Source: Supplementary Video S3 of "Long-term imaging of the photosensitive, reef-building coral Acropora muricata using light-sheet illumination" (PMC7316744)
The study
The authors built a wide light-sheet microscope and use it to film small live colonies of the coral Acropora muricata, with many polyps each. They test how coral tissue and polyps behave under different strengths of blue excitation light.

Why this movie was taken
It is one condition in a comparison of polyp behaviour under a lower blue irradiance, a higher blue irradiance and low white light. This one is the lower, 18.4 mW/cm2 (488 nm), with continuous imaging. The fragment had been moved from the main aquarium to the observation vessel before filming. One polyp and surrounding tissue are seen from above in a single merged panel. No dye is used: green is coral tissue autofluorescence; magenta is chlorophyll autofluorescence of the symbiotic algae (zooxanthellae) in the tissue. The coral skeleton is opaque and can cast shadows. The printed clock runs from 0.0 to 3.0 h over 84 frames (about 2 min apart if evenly spaced). No scale bar is visible in the frames supplied. It is not stated whether each frame is a projection or a single plane.

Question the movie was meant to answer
What do the polyp and its tentacles do over 3 h under this level of blue light, and does fluorescence change?

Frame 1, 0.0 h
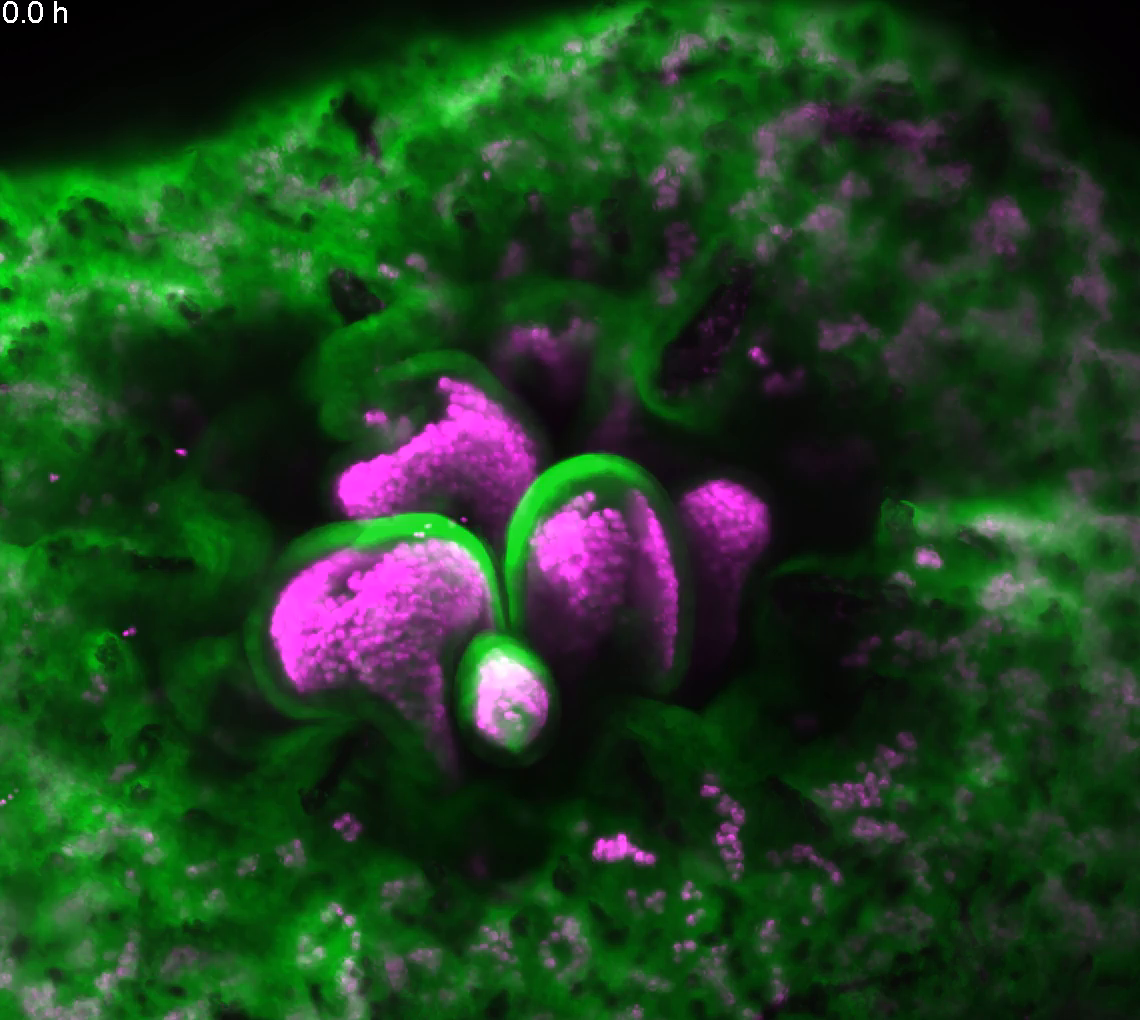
The animal is an Acropora polyp sitting in its skeletal cup, joined to its neighbours by a continuous sheet of living tissue, the coenosarc. Each tentacle is a hollow, two-layered tube: an outer epidermis, with stinging cells and muscle, and an inner gastrodermis whose cells house the algae, separated by thin mesoglea. Corals extend tentacles by muscle working against fluid in the gastric cavity, and retract them by contracting longitudinal muscle and expelling fluid. The algae supply photosynthate, so posture affects both feeding and how much light they receive. The experiment asks whether continuous blue light at 18.4 mW/cm² disturbs this behaviour or the fluorescence.

The polyp now holds its tentacles short, blunt and crowded together over the cup, which suggests partial retraction, plausibly a lingering response to the transfer; one frame cannot say whether it is opening or closing. The layering is clear: host autofluorescence, probably from GFP-like proteins, outlines the tentacles, while chlorophyll marks densely packed algae inside, many resolved as single grains. In the coenosarc the algae lie in scattered clusters, so the symbionts appear concentrated in the tentacles. Dark ground around them probably reflects the recessed cup and skeletal shadow rather than missing tissue. Strong chlorophyll signal shows pigmented symbionts are present, but does not measure their photosynthetic health.

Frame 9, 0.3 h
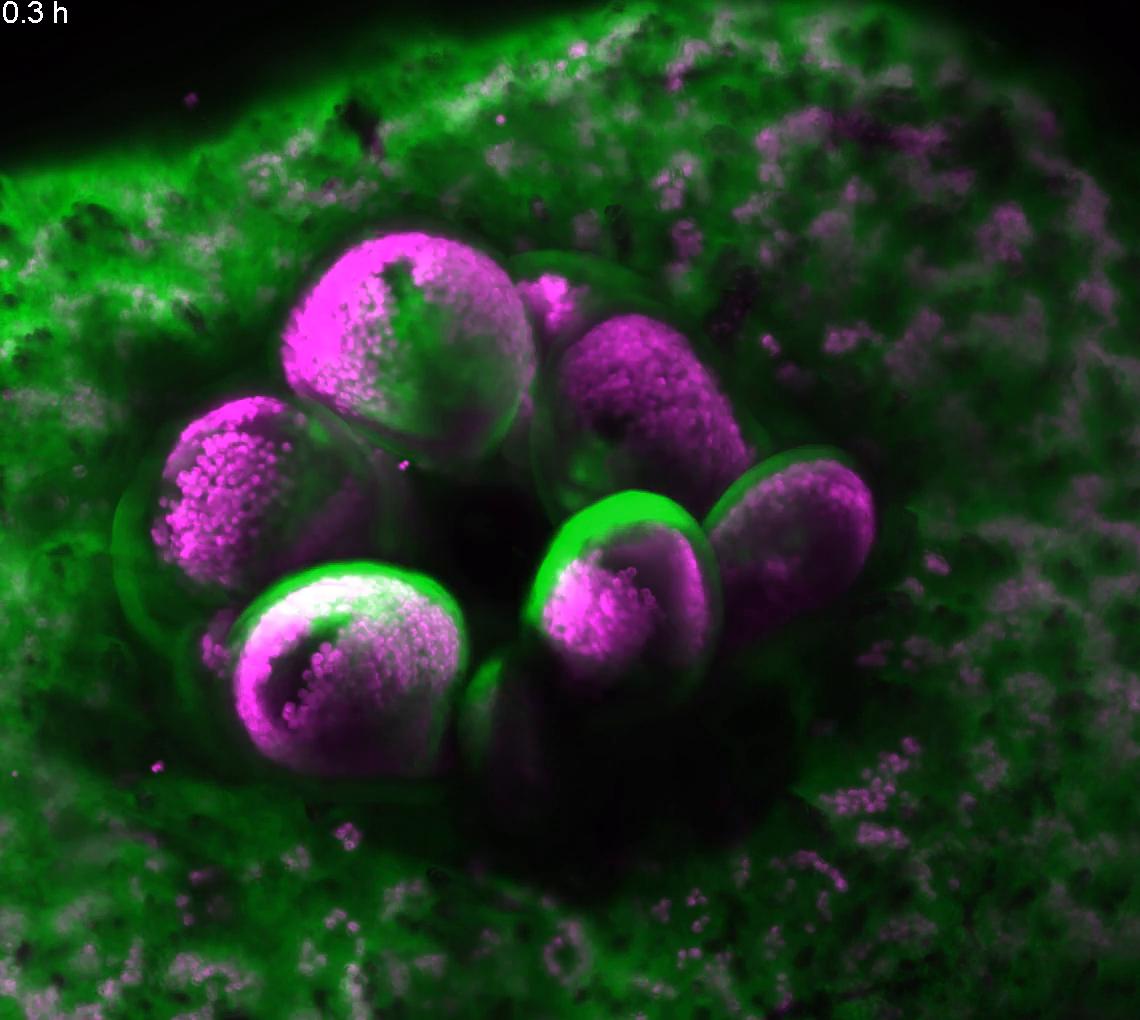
The polyp is opening, which settles the earlier question: the partly retracted crown is expanding under the blue light. One tentacle changes from a crumpled, notched mass to a smooth dome within the first frame interval, about 2 min, as an infolded wall would when fluid pushes it out. The others swell gradually until roughly 0.2 h, then the crown spreads quickly. They move off the centre into a ring around a dark gap, probably over the mouth, and a tentacle that had shown only a sliver of algae now bulges into view. One tentacle appears as repeated outlines at about 0.2 h, meaning it moved while that frame was being acquired.

Longitudinal muscle is probably relaxing while water fills the gastric cavity and tentacles. On the most swollen tentacle an algae-poor patch widens; its gastrodermis may be stretching, or it may be turning a sparser face upward. The small central tentacle swings aside and dims, probably through reorientation or shading.

The coenosarc does change. Its host signal falls by about a third to a half beside the crown and by up to about 15 to 20% farther away, while distant chlorophyll stays nearly steady. Coenosarc on the side away from the brightly lit tentacle rims loses both signals, so the rising crown is probably shading it. Elsewhere, early bleaching or a change in tissue height could contribute.

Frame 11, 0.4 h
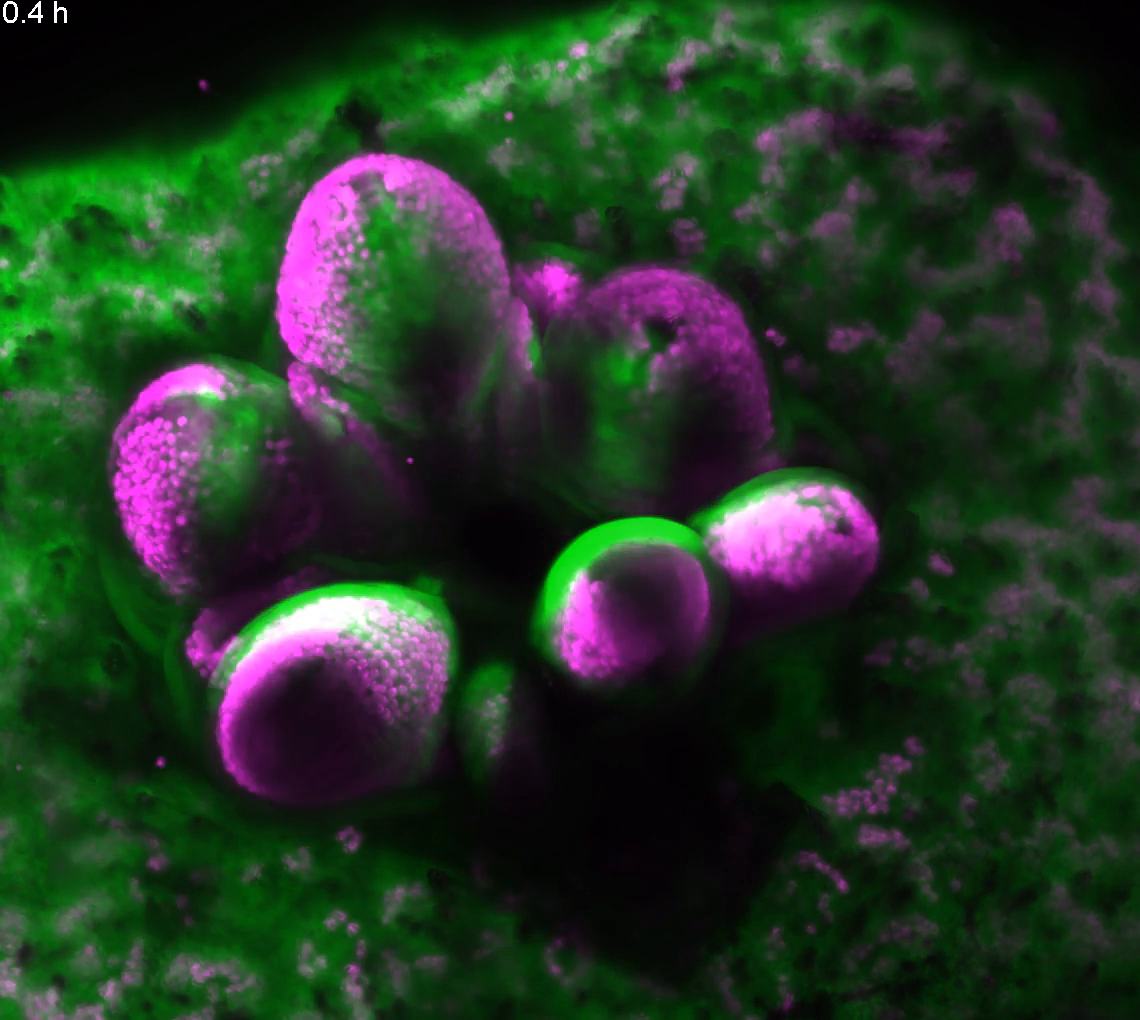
The polyp is still opening, and its tentacles now lengthen and lean outward as well as swell. The largest changes from a dome to an elongated ovoid over a few minutes, while its outward neighbours also pull away from the mouth region and expose their lower stalks. Fluid pressure is probably extending the relaxing tentacle walls, with muscle activity on opposite sides steering the lean. The fragment drifts only very slightly, so this is polyp movement.

As three tentacles tilt outward, each shows an algae-poor band toward the mouth-facing side. This favours rotation as a main reason for the widening patch noted earlier, although the looser spacing of algal grains suggests some stretching too. Chlorophyll signal rises sharply in the tentacle farthest to one side and grains reappear in the small dim one, too quickly for pigment synthesis, so both were probably turned away or shaded.

Behind the crown, host and chlorophyll signals in part of the coenosarc sink together almost to background, in a wedge on the side away from the lit tentacle rims. The extending tentacles almost certainly block the light sheet there, so this is shadow rather than bleaching or algal loss. Shade or depth may likewise explain the dark face on another tentacle.

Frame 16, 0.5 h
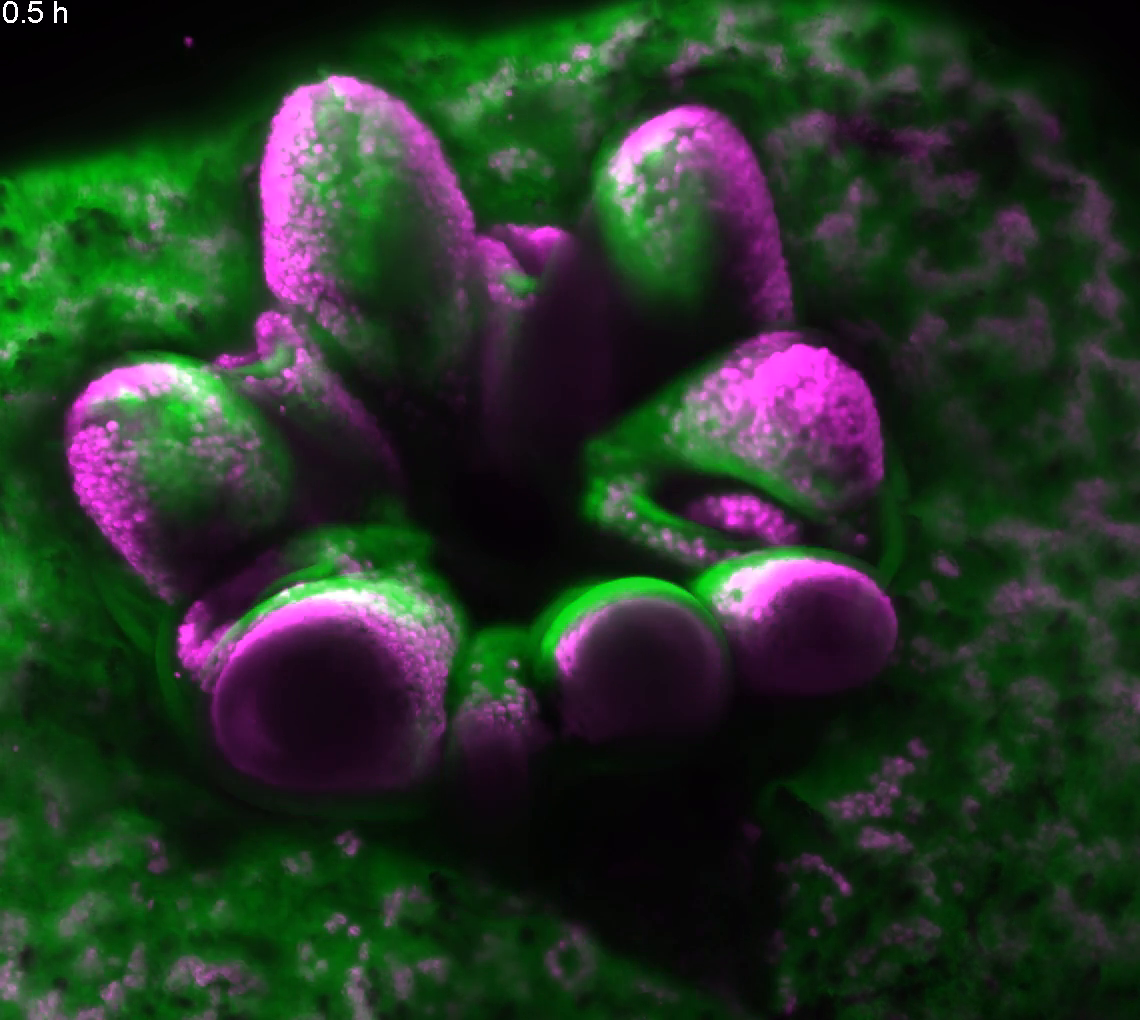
The polyp keeps opening, and a tentacle that had been hidden low in the crown now inflates into the ring. As its tall neighbour lengthens and swings away from the mouth, a small algae-packed fold appears in the gap, grows over several minutes, then swells abruptly into a broad lobe by 0.5 h. Its late, rapid rise suggests that tentacles fill and relax individually, perhaps as neighbours stop pressing on them. The dark, algae-lined cleft beside it may be an unfolded wall or a second short tentacle; movement during acquisition could also distort it.

The small, formerly dim tentacle widens and shows more algal grains, and short tentacle-like folds become clearer between larger tentacles, consistent with the alternating long and short tentacles known in *Acropora*. The tentacle whose chlorophyll signal had brightened now shows a dark face as it moves outward, further supporting turning or shading over pigment change. Coenosarc algae stay in place, with no clear fluorescence loss.

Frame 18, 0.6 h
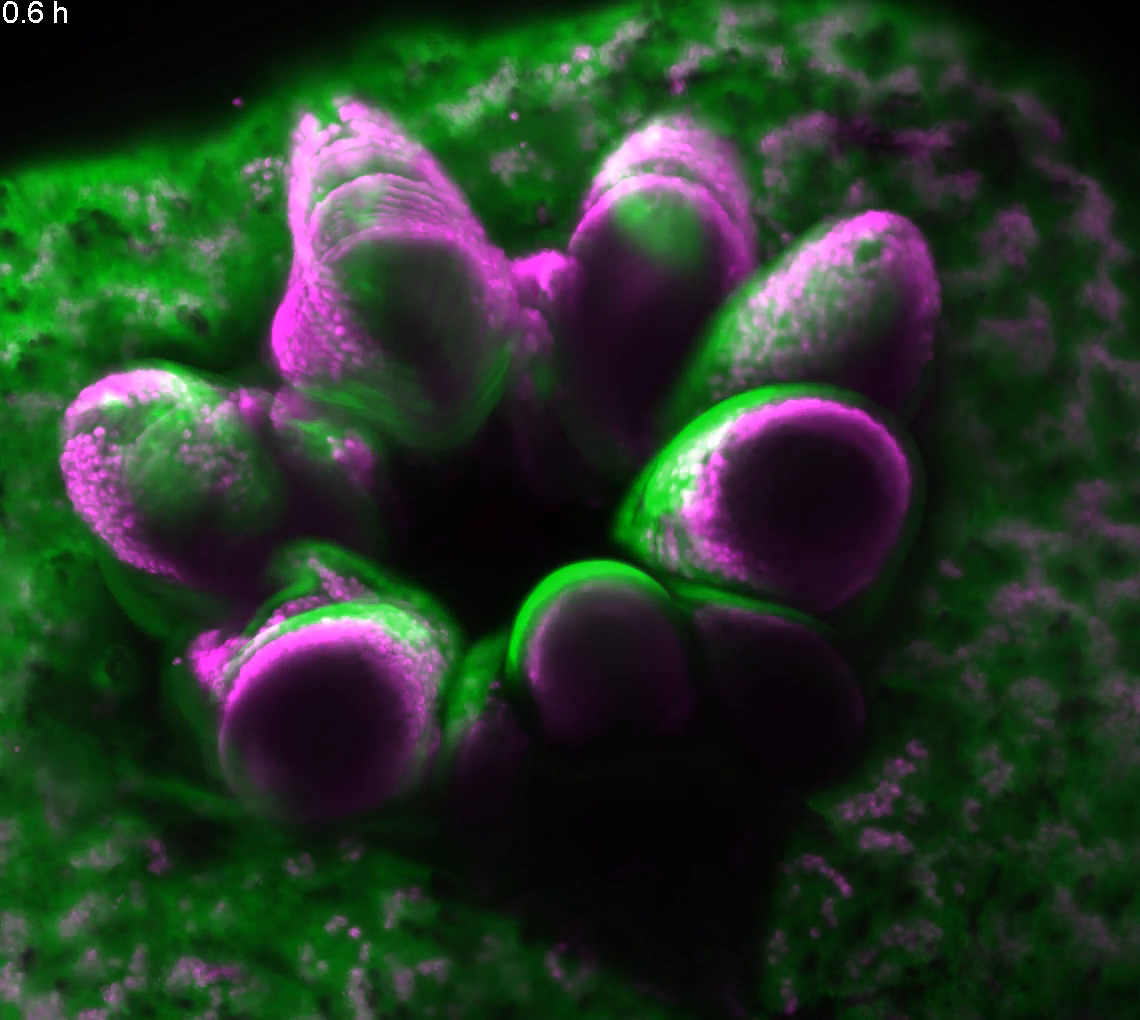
The polyp is still opening, and another full tentacle now fills beside the lobe that had just swollen. The algae-lined cleft noted earlier proves to be its slack, infolded wall: over a few minutes it passes through crowded, nested contours and smooths into a large rounded tentacle. Fluid probably enters and pushes out the folds as its muscles relax, although movement during acquisition may add to those contours. The neighbouring lobe lengthens into an ovoid and swings outward, making room.

Opening is not a uniform outward spread. The two tall tentacles opposite produce stepped, repeated outlines running from their tips toward the mouth, so they moved during that acquisition, probably bending upright or inward through longitudinal muscle on the mouth-facing side.

The tentacle next to the newly filled one dims sharply, and its algae probably lie in its neighbour's shadow. Dark round faces may likewise reflect shading, or tips reaching beyond the imaged depth, rather than algal loss. Lit coenosarc keeps its algal pattern and brightness.

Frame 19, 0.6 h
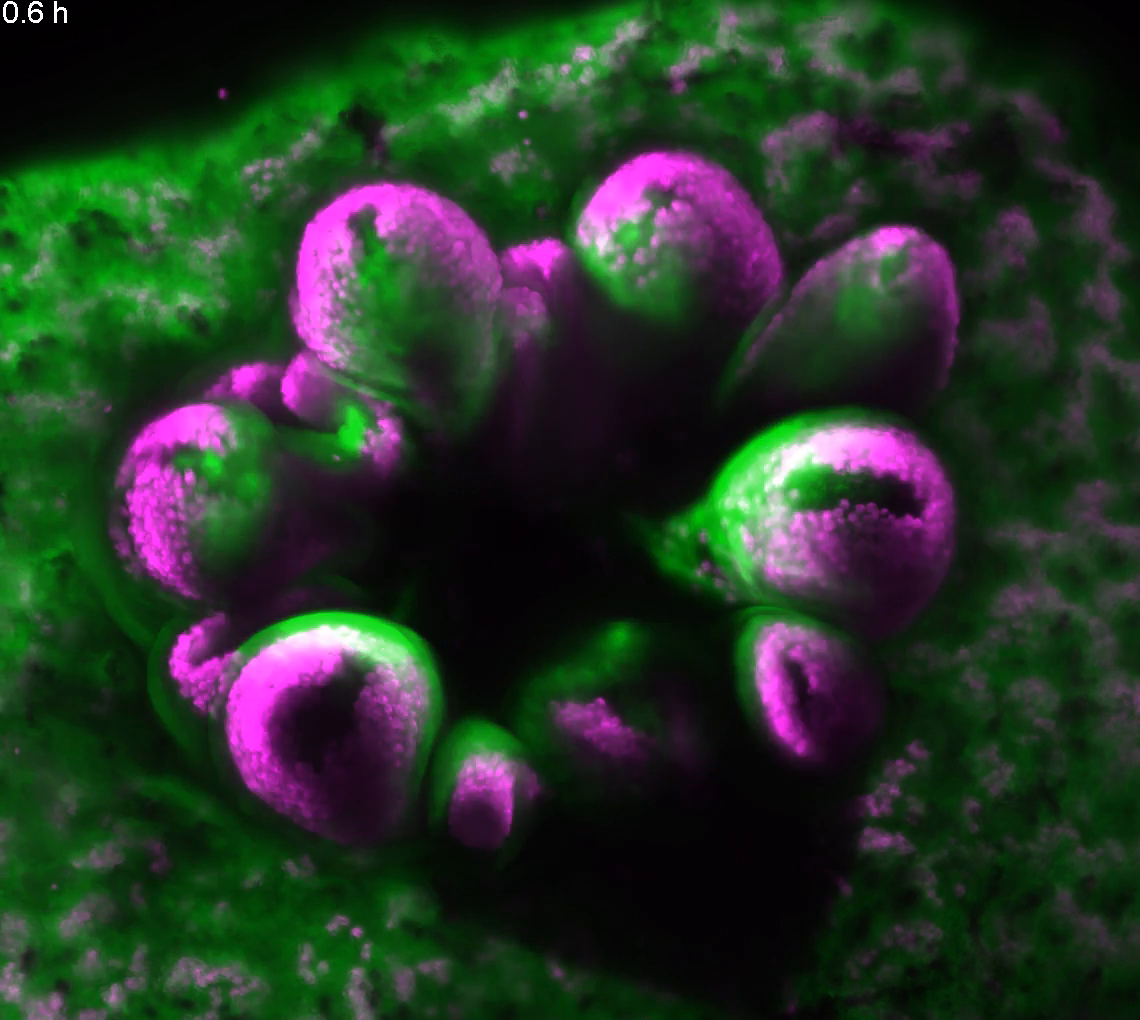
The polyp has interrupted its opening: within one or two frames most tentacles shorten into rounded knobs, while the crown stays spread in a ring. The little disc tissue visible beside the mouth also nearly disappears. Such a fast, near-simultaneous change fits contraction of longitudinal muscle, perhaps coordinated by the nerve net, pushing fluid back toward the gastric cavity. The stepped outlines of the two tall tentacles, read earlier as bending, were probably the start of this shortening. The trigger is unknown; spontaneous contraction and a response to light are both possible.

The dark round faces now carry dense algal grains, so those algae were not lost. The tips had probably stood beyond the imaged depth or in shade. Several rounded ends show an algae-poor patch, slit-like on two, plausibly sparse tip tissue puckered by contraction. The recently filled tentacle is one of these, still large and well lit. A different tentacle, the host-rimmed dome that has bordered the mouth since the crown first opened, collapses to a faint clump of algae, probably slackening or sinking, while its shaded neighbour reappears as a small ovoid. Short tentacles emerge between larger ones. Coenosarc fluorescence is unchanged from the previous frame.

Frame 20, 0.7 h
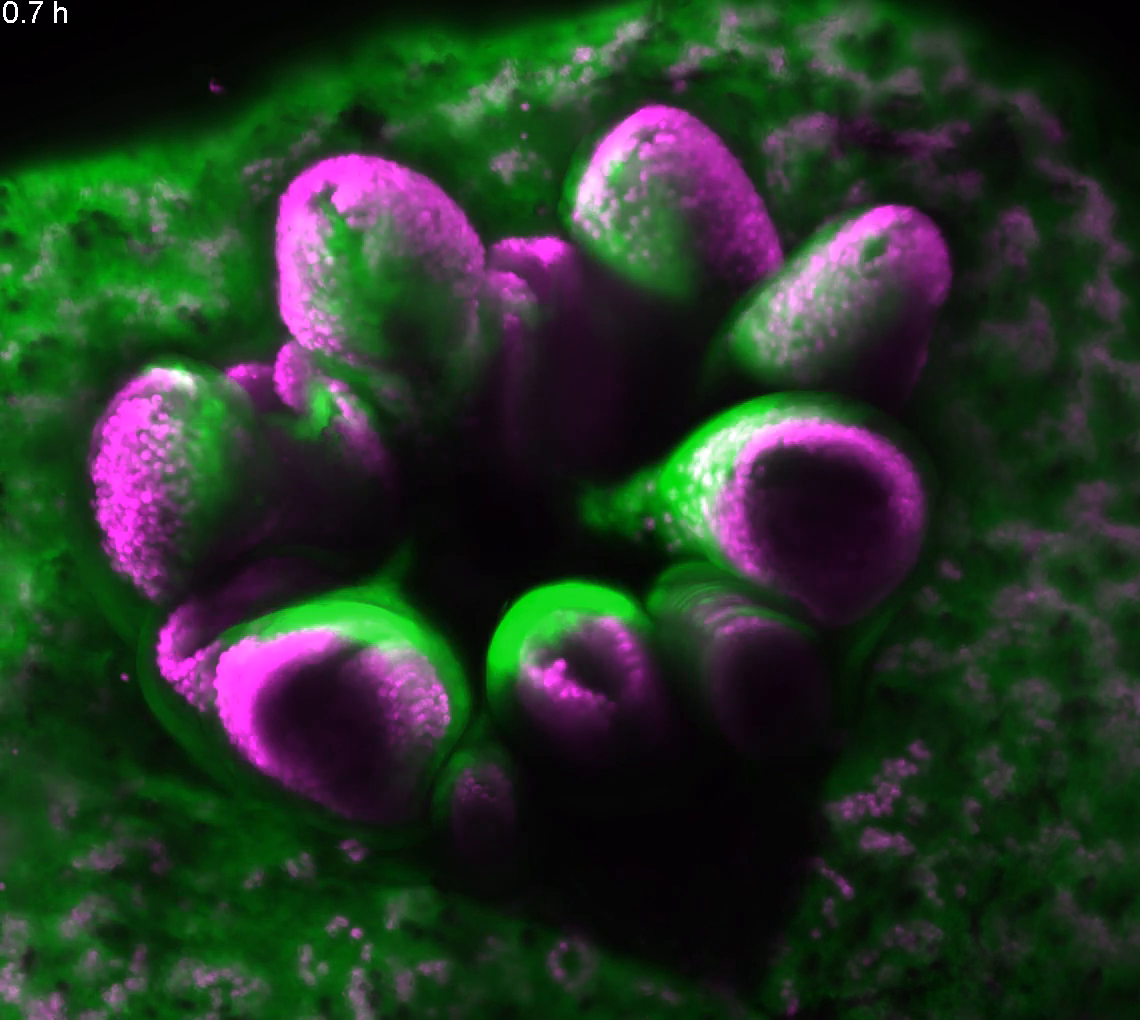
The polyp reverses the brief contraction and resumes opening, so the shortening was a pause rather than closure. The knobbed tentacles lengthen back into ovoids, and those on one side of the ring lean farther out over the coenosarc. Longitudinal muscle has probably relaxed, letting fluid return from the gastric cavity.

The slack lobe beside the mouth refills into a smooth dome with a bright host-tissue rim, showing that its dimming was reversible. Its algae still ring a dark hollow, perhaps an infolded or incompletely expanded tip. The small slit-tipped tentacle next to it widens and shows stepped outlines, so it was moving during acquisition.

On two large tentacles, the slit or patch gives way to a broad dark face as they re-extend. This return with length supports tips leaving the imaged depth or falling into shade, not algal loss. A small tentacle between larger ones dims, probably shaded by them. Coenosarc algae keep their pattern, with no clear fluorescence loss.

